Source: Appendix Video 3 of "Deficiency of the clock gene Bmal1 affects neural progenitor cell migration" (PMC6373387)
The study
The authors compare mice lacking the core circadian clock gene Bmal1 with wild-type littermates, in the brain and in culture, and ask whether the clock gene and reactive oxygen species have any bearing on the migration of neural progenitor cells.

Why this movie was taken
It is one of the treatment conditions in the culture migration assay. Neurospheres (balls of neural progenitor cells) were grown from the forebrain of newborn wild-type (Bmal1+/+) mice, passaged, and seeded on a poly-D-lysine-coated surface in migration medium containing 80 µM hydrogen peroxide. The protocol seeds neurospheres of about 100–150 µm diameter. Single panel, live phase-contrast, greyscale, with no fluorescent marker. 100x magnification; 25 frames, one every 60 min, covering the first 24 h after seeding. No clock or scale bar is visible in the two frames checked.

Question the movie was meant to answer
What do wild-type neurospheres and their cells do over the first day after seeding when hydrogen peroxide is present, and how far and how fast do any cells move?

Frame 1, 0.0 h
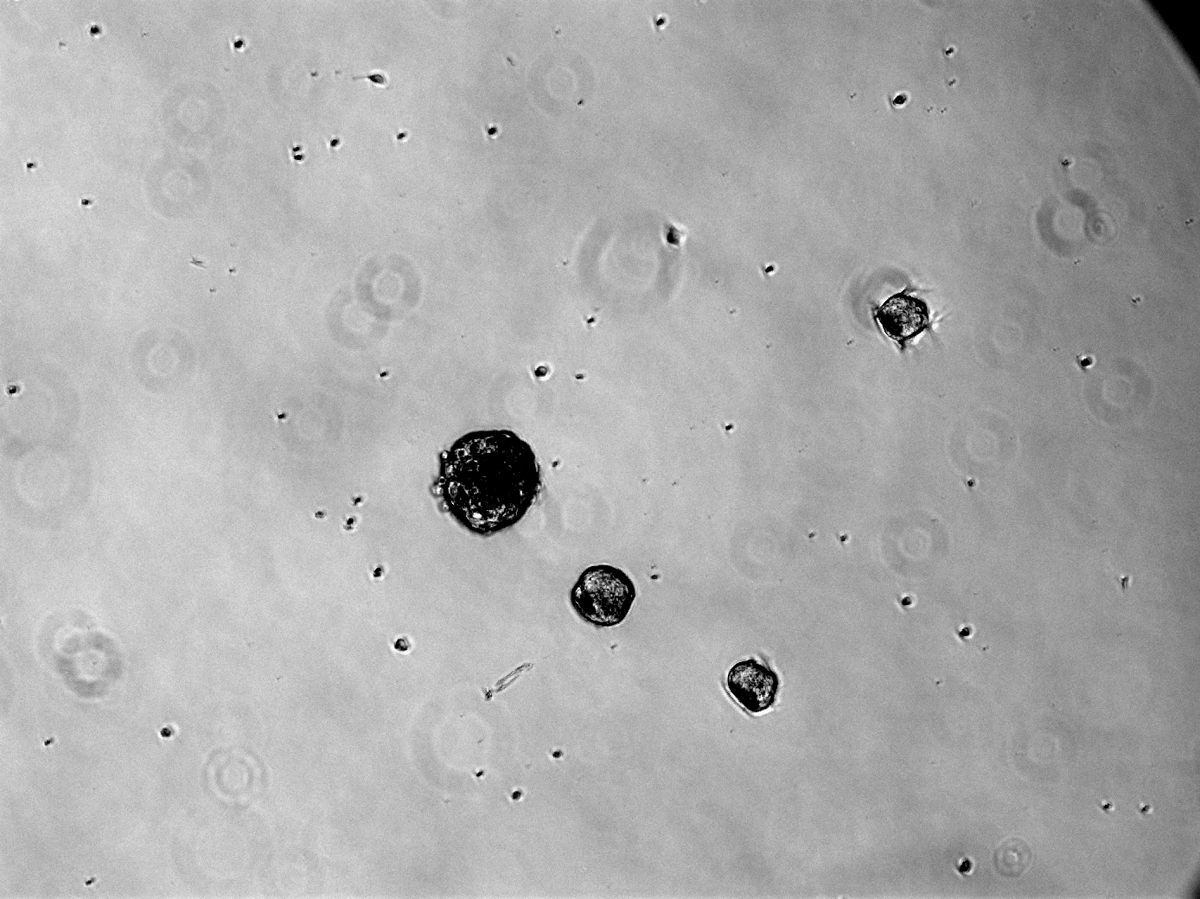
Neurospheres are clonal or aggregated balls of neural stem and progenitor cells that float while growth factors keep them dividing, held together by cadherin junctions and their own matrix. On poly-D-lysine, a positively charged coat, the outer cells normally stick, extend processes and crawl outward, so a halo of migrating cells spreads while the ball flattens. That needs actin-driven protrusion, adhesion turnover and loosening of cell-cell contacts. Hydrogen peroxide enters cells and oxidises cysteines on phosphatases, kinases and cytoskeletal regulators; low doses can act as a signal, while higher doses can stall movement or kill. These spheres have intact Bmal1, so the test is how clock-competent progenitors cope with an imposed 80 µM load.

At this point the spheres are still compact, with no migration halo. The largest is too thick to pass much light and carries loosely attached rounded cells on one flank, either shed or just beginning to loosen. Two smaller spheres have mostly smooth rims, but the one lying farthest from the large sphere already puts out short spiky processes, suggesting that attachment has begun there. The scattered small, round bodies are probably single cells, dead cells or fragments; a few are elongated or have a tail. Any peroxide effect cannot yet be judged.

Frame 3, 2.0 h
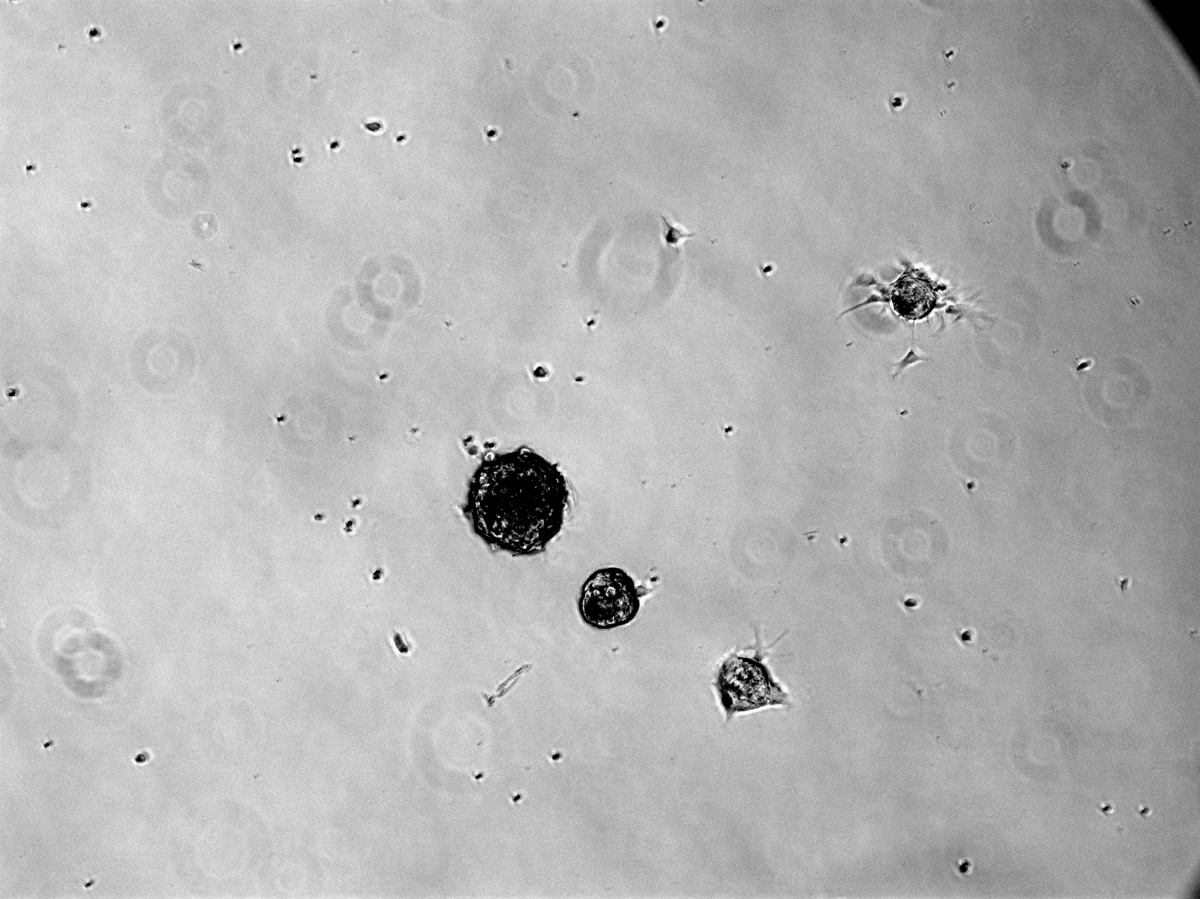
The progenitors are switching from cohesion to crawling, first in the smaller spheres. In the sphere farthest from the large one, short spikes lengthen by 1 h, and by 2 h cells with tapering processes surround a smaller, rounder core. One cell now sits about a sphere's width away, joined by a thin thread, probably a trailing process or retraction fibre. Presumably actin-driven protrusions grip the coat and pull cells out as their junctions loosen.

The lowest small sphere becomes angular and sends out long processes, as expected when anchored edge cells pull on a cohesive ball. The middle sphere only begins, with one protrusion. The large sphere shifts, perhaps by rolling before it adheres firmly, and its rim roughens.

A few single cells change shape or relocate, so some of the scattered bodies are live; most stay put. Peroxide at 80 µM has not blocked early adhesion or protrusion, but without an untreated comparison its effect on speed is unknown.

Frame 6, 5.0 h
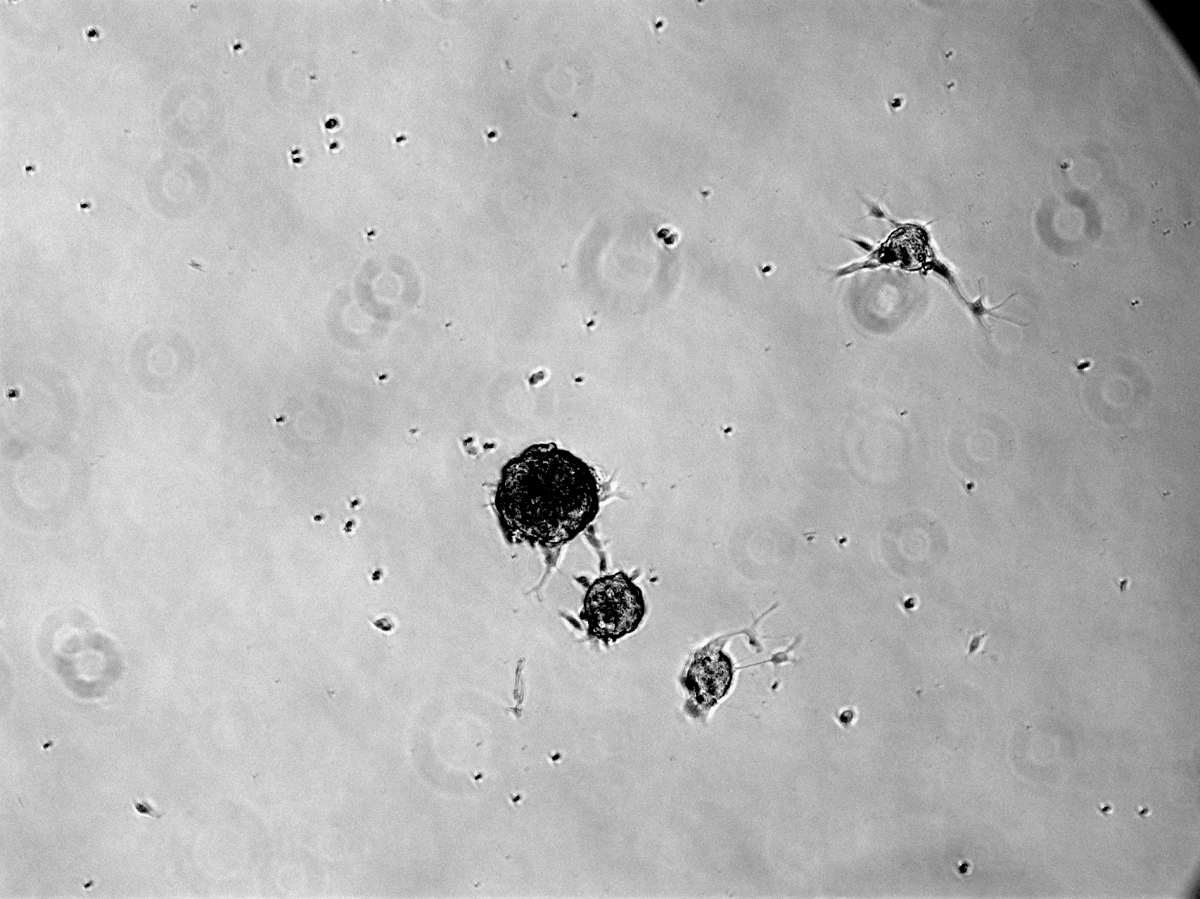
The progenitors now pull on the coat and on each other, and movement is two-way. Around the farthest sphere, the fringe of processes condenses into a few thick arms while the core shifts by most of its width. The tethered cell is no longer separate by 3 h, probably drawn back in, and by 5 h another leads on a long arm with branched processes.

The lowest sphere sends out two branched cells, one on a thin thread. Its other long arm peaks at 4 h and is gone by 5 h, leaving a rounded cell near its former tip, probably detached.

The large and middle spheres lag. A cell emerging from the large sphere at 3–4 h is lost from view by 5 h, when a cellular bridge links the two spheres and the middle one sprouts stubby processes.

A free star-shaped cell rounds by 3 h and looks like a doublet by 5 h, suggesting division. Thus peroxide permits traction and protrusion, but escape remains sparse.

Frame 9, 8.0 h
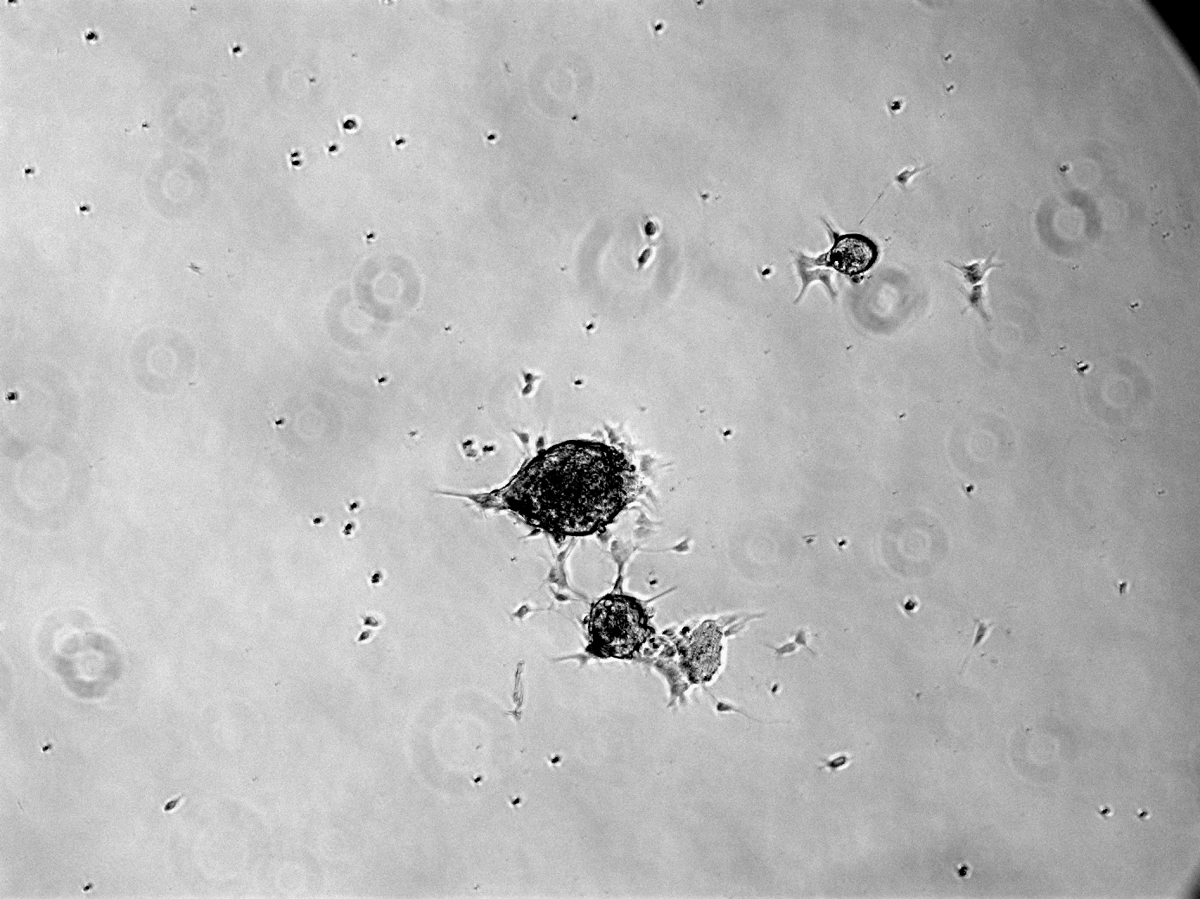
The spheres are shifting from tethered pulling to real escape. Cells leading from the farthest sphere stretch their link from a thick arm at 6 h to a thread at 7 h; by 8 h it has gone, leaving two adjoining cells free while the core has moved about its own width the other way. Opposed traction probably thinned the link until junctions or trailing adhesions gave way. Another cell leaves that core on a fine thread, and the lowest sphere's tethered cell also breaks free.

The large sphere no longer lags: edge cells fan out on one side while a tapering arm opposite stretches it into a teardrop. Cellular bridges multiply between it and the middle sphere, which is joined by the flattening lowest sphere by 7–8 h, so neighbours compete with outward dispersal.

The rounded cell near the lowest sphere re-elongates and moves, so its rounding was not death. A free doublet separates and another single cell becomes a pair, both suggesting division. Peroxide has therefore not stopped motility; any slowing remains unmeasured.

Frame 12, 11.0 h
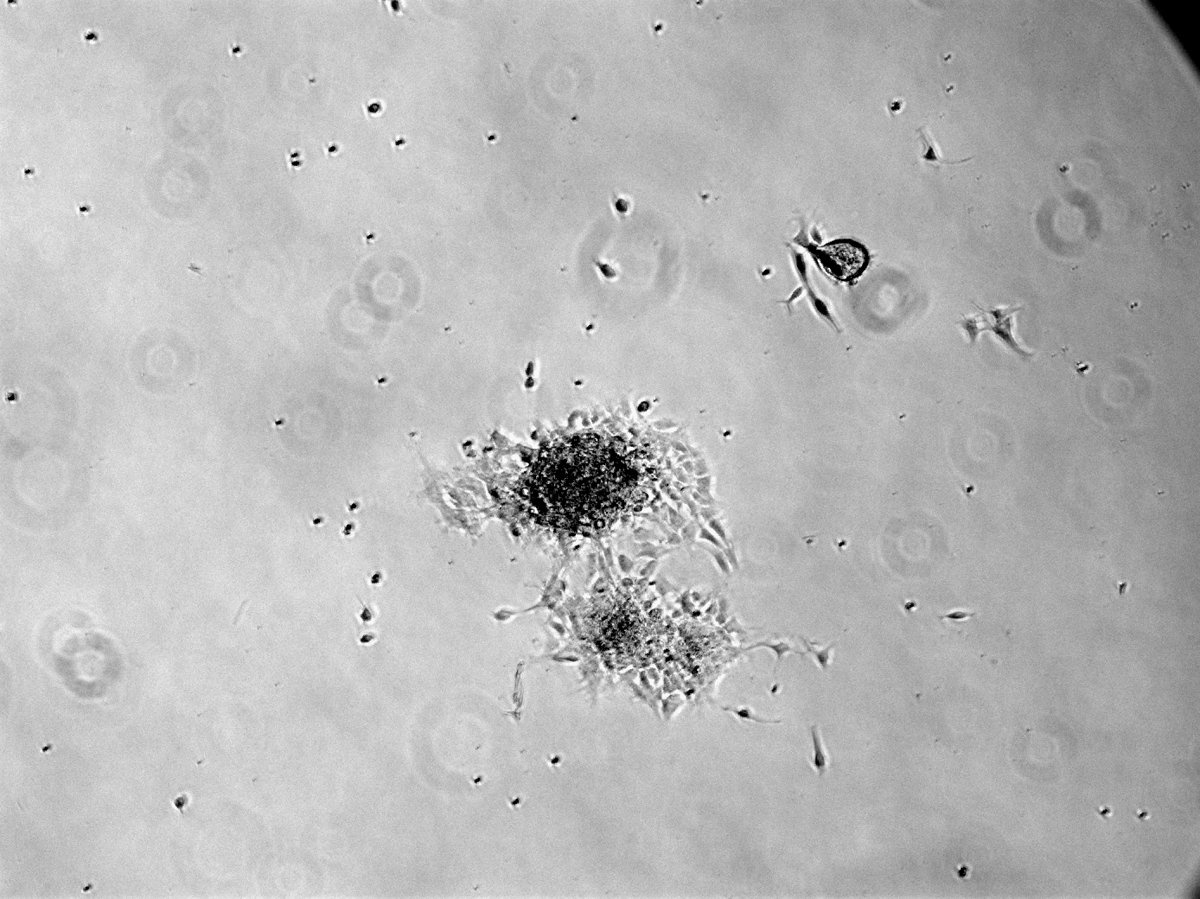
The spheres are now spreading as tissue, as adhesion to the coat overcomes the cohesion that kept them round. The large sphere loses its sharp rim by 10–11 h, its tapering arm broadens into a fan, and on the opposite side a sheet of touching cells advances about half the sphere's 8 h width in three hours. If that width was 100–150 µm, the front moves at roughly 15–25 µm/h. Elongated cells line part of its edge, probably pulling. This is too fast for proliferation alone, so stacked cells must be moving down and outward.

The middle and lowest spheres flatten and merge, most abruptly from 10 to 11 h. Cells from both sides fill the bridged gap, so bridging is now feeding a shared sheet more than opposing dispersal, and processes rejoin the cells ahead of it.

The farthest sphere keeps a compact core, sending elongated cells out in a short chain, while its threaded cell is free by 9 h. Above the large sphere, the free pair that formed by 6 h draws into one outline at 9 h and shows two bodies again by 10–11 h, as expected of two motile cells, probably sisters, that lose and regain contact. Collective spreading thus proceeds under peroxide.

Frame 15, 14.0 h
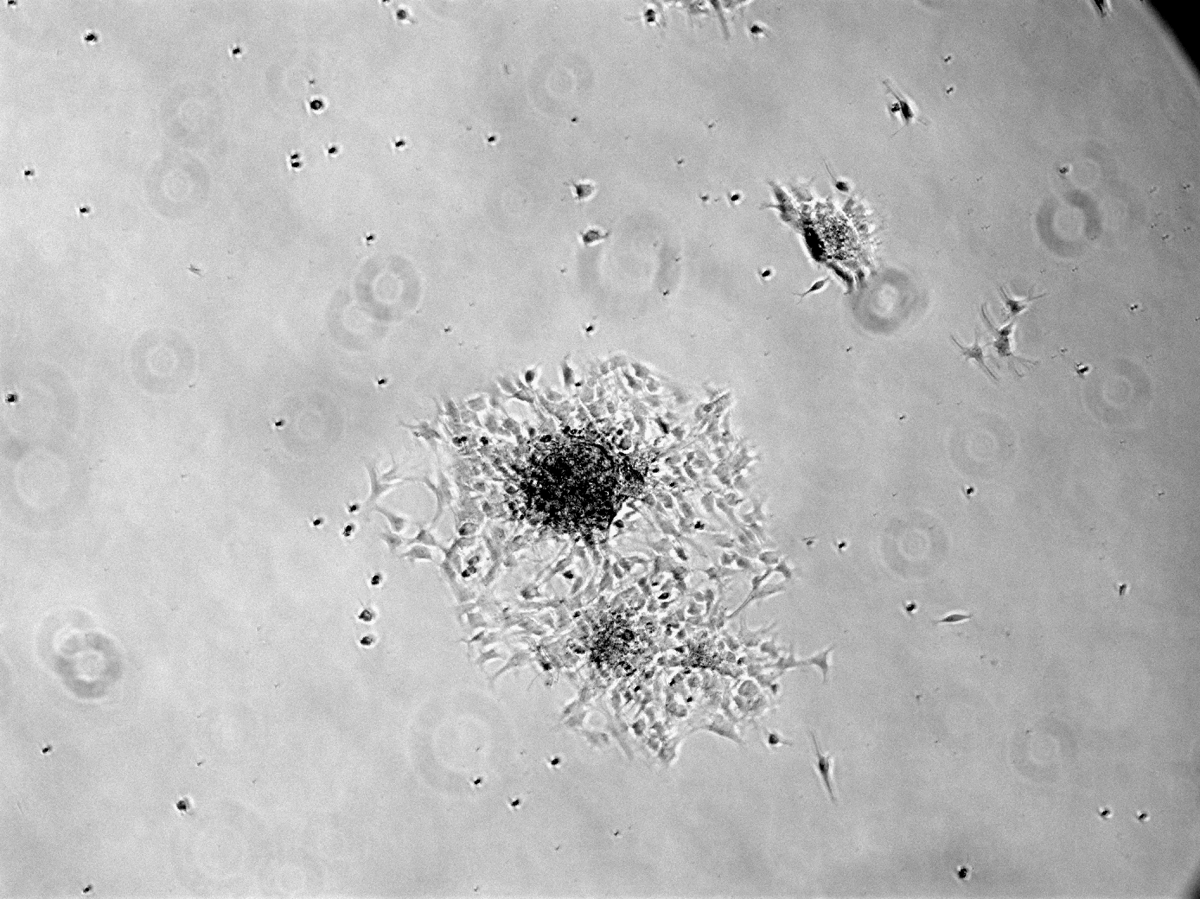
The progenitors now move mainly as one shared sheet, which covers about 1.8 times the area it did at 11 h, the largest gain so far. Cells from all three nearby spheres close most of the gap between them by 13 h, and the sheet advances on nearly every side. Above the large sphere its edge gains about half that sphere's original width in three hours, roughly 16–25 µm/h if the sphere was seeded at 100–150 µm. The front overtakes cells that had left earlier and reaches the free doublet. By 14 h, star-shaped cells reach out along the edges and small openings appear inside, probably because cells pull outward while keeping contacts. The dense core persists and may still supply cells.

The farthest sphere first loses its outgoing chain, probably by reabsorption, leaving one cell free at 12 h. Its smooth, round core then flattens abruptly by 13 h and is fringed with processes by 14 h, so its delay reflected late wetting of the coat, not immobility. Beyond it, cells enter from outside the view, so at least one unseen sphere is also spreading. Isolated cells mostly move little, so spreading outpaces individual escape. Peroxide clearly does not prevent this; whether it slows it remains unknown.

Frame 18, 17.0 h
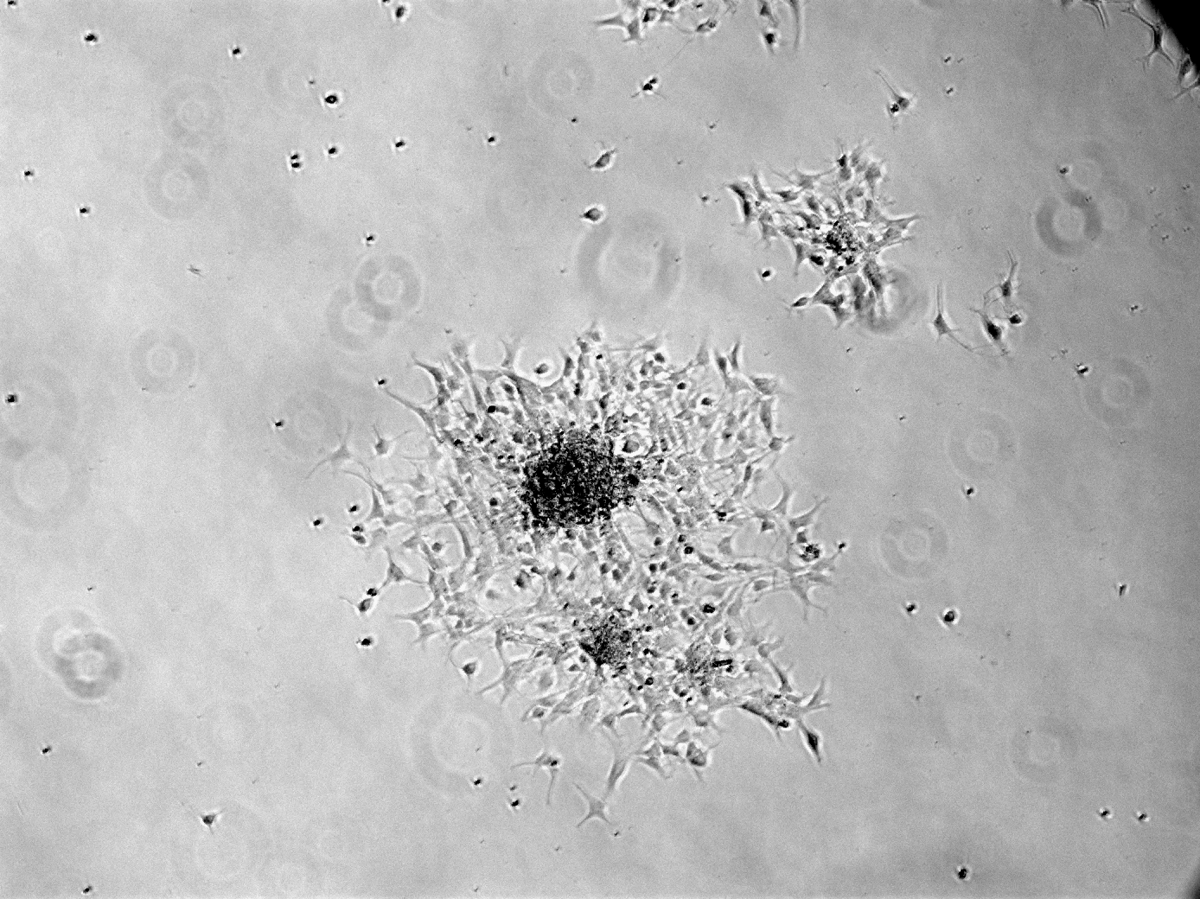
The progenitors are loosening from a continuous sheet into a stretched network, as outward traction thins the tissue faster than the cores refill it. Most of the edge gains about a third of the main core's width, roughly 11–17 µm/h on the earlier scale assumption; the side above the core gains less. Star-shaped and spindle cells make the front ragged, and internal gaps widen while many contacts persist. The main core's dark area falls by about 10–15%, consistent with cells leaving it.

The farthest sphere, last to flatten, disperses fastest: by 16–17 h its core is a remnant among branching cells and its span is over half again as wide, supporting delayed spreading rather than lost motility. One cell of the nearby trio moves toward it by 16 h, then stalls, still trailing a process.

Below, a formerly free cell rejoins the front. Another, previously elongated, stays round from 15 to 17 h, more like lost adhesion than division. Dark round cells within the sheet roughly double in number while the sheet grows by about a quarter. They could be dividing, loosened or dying, so peroxide toxicity remains unresolved.

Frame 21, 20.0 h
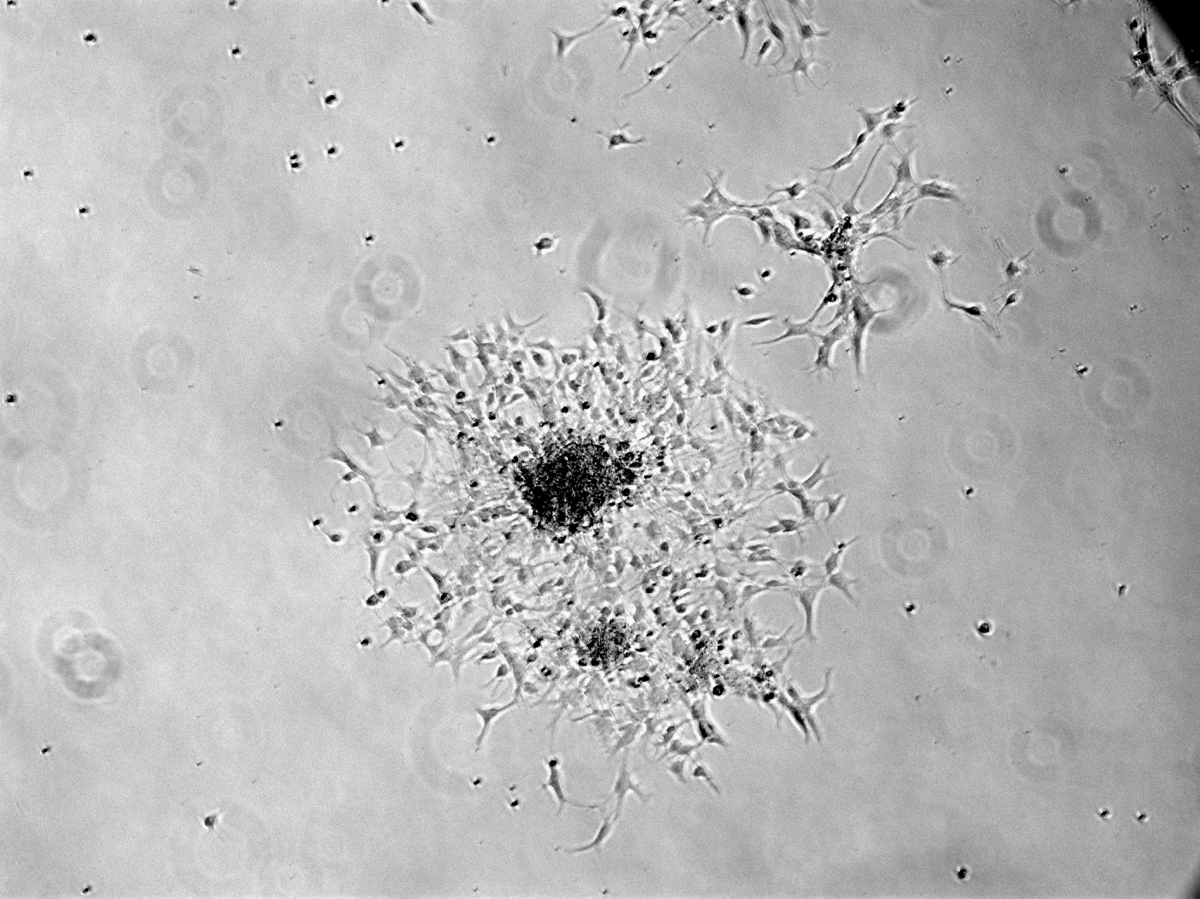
The shared sheet is slowing and rearranging internally more than it expands. Its edge above the main core gains about a quarter of the core's width, roughly 8–13 µm/h on the earlier scale assumption, while most other sides gain less. Arched edge cells border widening gaps, suggesting that traction persists even where the front stalls. The main core barely shrinks, so net supply from it may be low.

The farthest sphere keeps dispersing: its span grows by nearly half as its cells draw into branching chains around a small remnant. A formerly free cell is incorporated into one chain by 18–19 h. At 19 h a spindle cell nearly bridges to the main sheet, but the gap is open again by 20 h, so contact is not secured.

Round, dark cells become more obvious around the main and lower cores. They could be loosening, dividing or dying, and phase contrast cannot separate these. Peroxide may contribute to the slowing, but untreated wild-type spheres in a sister movie of this study also gain less ground each hour after 14 h, so thinning of the cell supply could explain it without peroxide.

